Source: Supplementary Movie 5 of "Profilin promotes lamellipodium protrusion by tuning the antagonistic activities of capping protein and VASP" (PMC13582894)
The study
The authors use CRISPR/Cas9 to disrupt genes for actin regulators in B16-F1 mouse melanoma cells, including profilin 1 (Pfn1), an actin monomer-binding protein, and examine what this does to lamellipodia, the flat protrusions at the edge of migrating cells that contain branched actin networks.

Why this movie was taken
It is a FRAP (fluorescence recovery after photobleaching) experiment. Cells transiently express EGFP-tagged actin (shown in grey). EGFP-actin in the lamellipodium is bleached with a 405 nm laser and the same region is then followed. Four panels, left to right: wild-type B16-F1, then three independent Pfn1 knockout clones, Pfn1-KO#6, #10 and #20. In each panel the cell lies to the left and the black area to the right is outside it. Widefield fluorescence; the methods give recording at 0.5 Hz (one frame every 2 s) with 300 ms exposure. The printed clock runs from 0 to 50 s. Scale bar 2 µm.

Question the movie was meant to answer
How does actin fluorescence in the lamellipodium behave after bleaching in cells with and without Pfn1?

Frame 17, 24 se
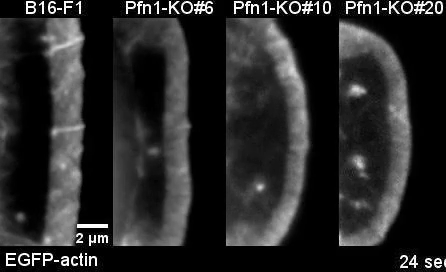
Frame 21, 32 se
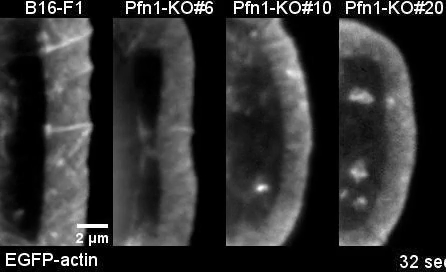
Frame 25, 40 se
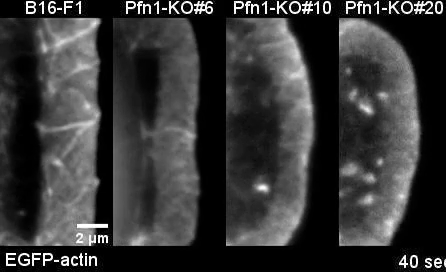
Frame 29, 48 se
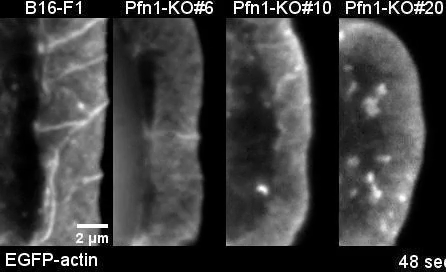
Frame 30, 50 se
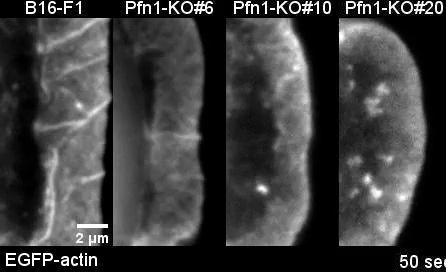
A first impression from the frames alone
A long-lived actin focus becomes the node for two successive bundles. Seen: a compact bright focus is in the band by about 18 s and can be followed as it drifts slowly rearward. The oblique bundle seen from about 28-30 s comes to run from its neighbourhood to the lower microspike's tip. At 44-50 s the edge-parallel bundle starts at the same focus, while the oblique link fades. Inference: the focus acts as a mechanical or crosslinking node (nascent adhesion, myosin cluster, or crosslinker aggregate) that captures filaments and passes tension from microspike to arc. The notes describe the bundles but not this common origin.

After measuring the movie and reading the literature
Actin bundle sweeps back toward a slow spot
In one normal melanoma cell, a bright actin spot lagged behind the surrounding actin until a bundle formed at the cell edge swept back toward it, and an edge-parallel bundle then appeared through the same area; whether the spot catches or organises the bundles is untested.

The deciding tests cannot be run here: the movie shows actin only, in one wild-type cell, with one event. Whether a bright spot captures filaments, carries tension or is an adhesion is therefore untested.

What is seen is modest. After bleaching, new actin network grows from the cell edge. A compact spot can be followed in it from 18 to 44 s. Up to 32-38 s it drifts rearward at about 1.0 µm/min, while control spots and the neighbouring microspike root move at about 2.7 µm/min. The back of the band beside it is also slow, so the spot need not be special. From 38 to 44 s it speeds up to match the bundle.

The proposed common origin is not supported. The oblique bundle is first visible beside the cell edge, and its lower part is then about 0.8 µm in front of the spot. It sweeps rearward and the gap narrows, with an intensity dip between them until 42 s. Its visible end is no closer to a spot than random points in the band would be. Its lower part then passes continuously into the upper arm of the edge-parallel bundle, whose end lies about 0.7-0.8 µm above the spot.

Three measurements go against reading the spot as a bystander. The bundle's axis points ever closer to it, 4.3 to 1.3 pixels. The gap stops closing at 38 s as the two begin to move together. And once the spot itself is masked, the edge-parallel bundle brightens along its whole length within one frame interval, with the parts beside the spot not late. My earlier statement that it brightened elsewhere first is withdrawn. Late capture remains possible, as does shared flow.

The likeliest account is a tilted bundle swept to the back of the lamellipodium and incorporated into an arc. That conversion is known in B16F1 cells, with myosin II entering a knob at the base of the filopodium. Adhesions that slow the flow locally are also known, and simulations form arcs in front of them. Left as new is one possible meeting of an edge-born bundle with a pre-existing slow spot.

The source paper uses the movie for assembly rate. Supplementary Fig. 6C shows the same cell but ends before the arc, and Supplementary Fig. 10 does not analyse such foci. The one other actin movie opened cannot resolve the event. Many spots, imaged faster with paxillin and myosin II, would decide.

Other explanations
(A) Node that captures a bundle. For: axis converges to 1.3 px, co-motion f24-27, arc passes by it. Against: bundle starts at the edge, visible end no nearer a focus than chance, dip to 42 s, arc end not at the focus. Arc timing does not decide. Capture about 25%; both bundles originating there about 7%; tension passing to the arc unmeasured.
(B) Nascent adhesion or local slow zone. For: 0.55 against 1.40 px/frame; nearby band rear 0.63. Against: it speeds to 1.94 at f24-27, so any anchorage would be transient; no marker. About 35%, overlapping others.
(C) Myosin II cluster, like the published knob. For: same cell line and similar arc outcome. Against: focus appears about 10 s before the bundle and is not seen as its base; no marker. About 20%, overlapping.
(D) Dorsal fold, ruffle or endocytic actin patch. For: rapid arc brightening, puncta in Movie 4. Against: streak follows the band. About 15%; not excluded in widefield.
(E) Splice or display artefact. Held frames precede the event; rejected.

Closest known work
Nearest, PMC2910478 (opened): in B16F1 cells lateral filopodia take up myosin II in a knob at their base, merge and become actin arcs. Same: cell line and bundle-to-arc conversion. Different: minutes rather than seconds, myosin imaged, knob at the base; here the spot exists before and apart from the bundle.
PMC2535565 (opened): nascent adhesions locally slow lamellipodial flow within seconds. Same: local slow spot. Different: paxillin imaged; no bundle meeting a spot in passages read.
PMC8553091 (opened): simulated arcs in front of adhesions. Different: simulation.
Nemethova et al. 2008: seen only as a citation in PMC2910478.
Left as new: only the possible meeting of an edge-born bundle with a pre-existing slow spot, seen once.

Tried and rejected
Withdrawn from my first report: that the arc brightens elsewhere before the focus (the focus-masked test found no order); that the bundle starts more than 1 µm from the spot (lowest visible part is about 0.8 µm); that the bundle overtakes the spot until 44-46 s (gap stops closing at 38 s).
Chance test run, hand-read ends, 4 frames per structure at most, not independent. Mixed: oblique and lower-spike ends at chance (P 0.22-0.54); second oblique lower end at chance at f25-26 (0.92, 0.84) but P 0.02 at f28 and 0.13 at f30; short spike root 0.04-0.05; arc upper end 0.04 at f28 and 0.52 at f30. The low values are peaks 2-3 px from the end and probably belong to the bundle itself, so the test has little power. Focus 3 velocity unstable (-1.35 to +3.17). Backward tracking before f13 jumped. Stage drift is not independently measured (registration failed at f30).

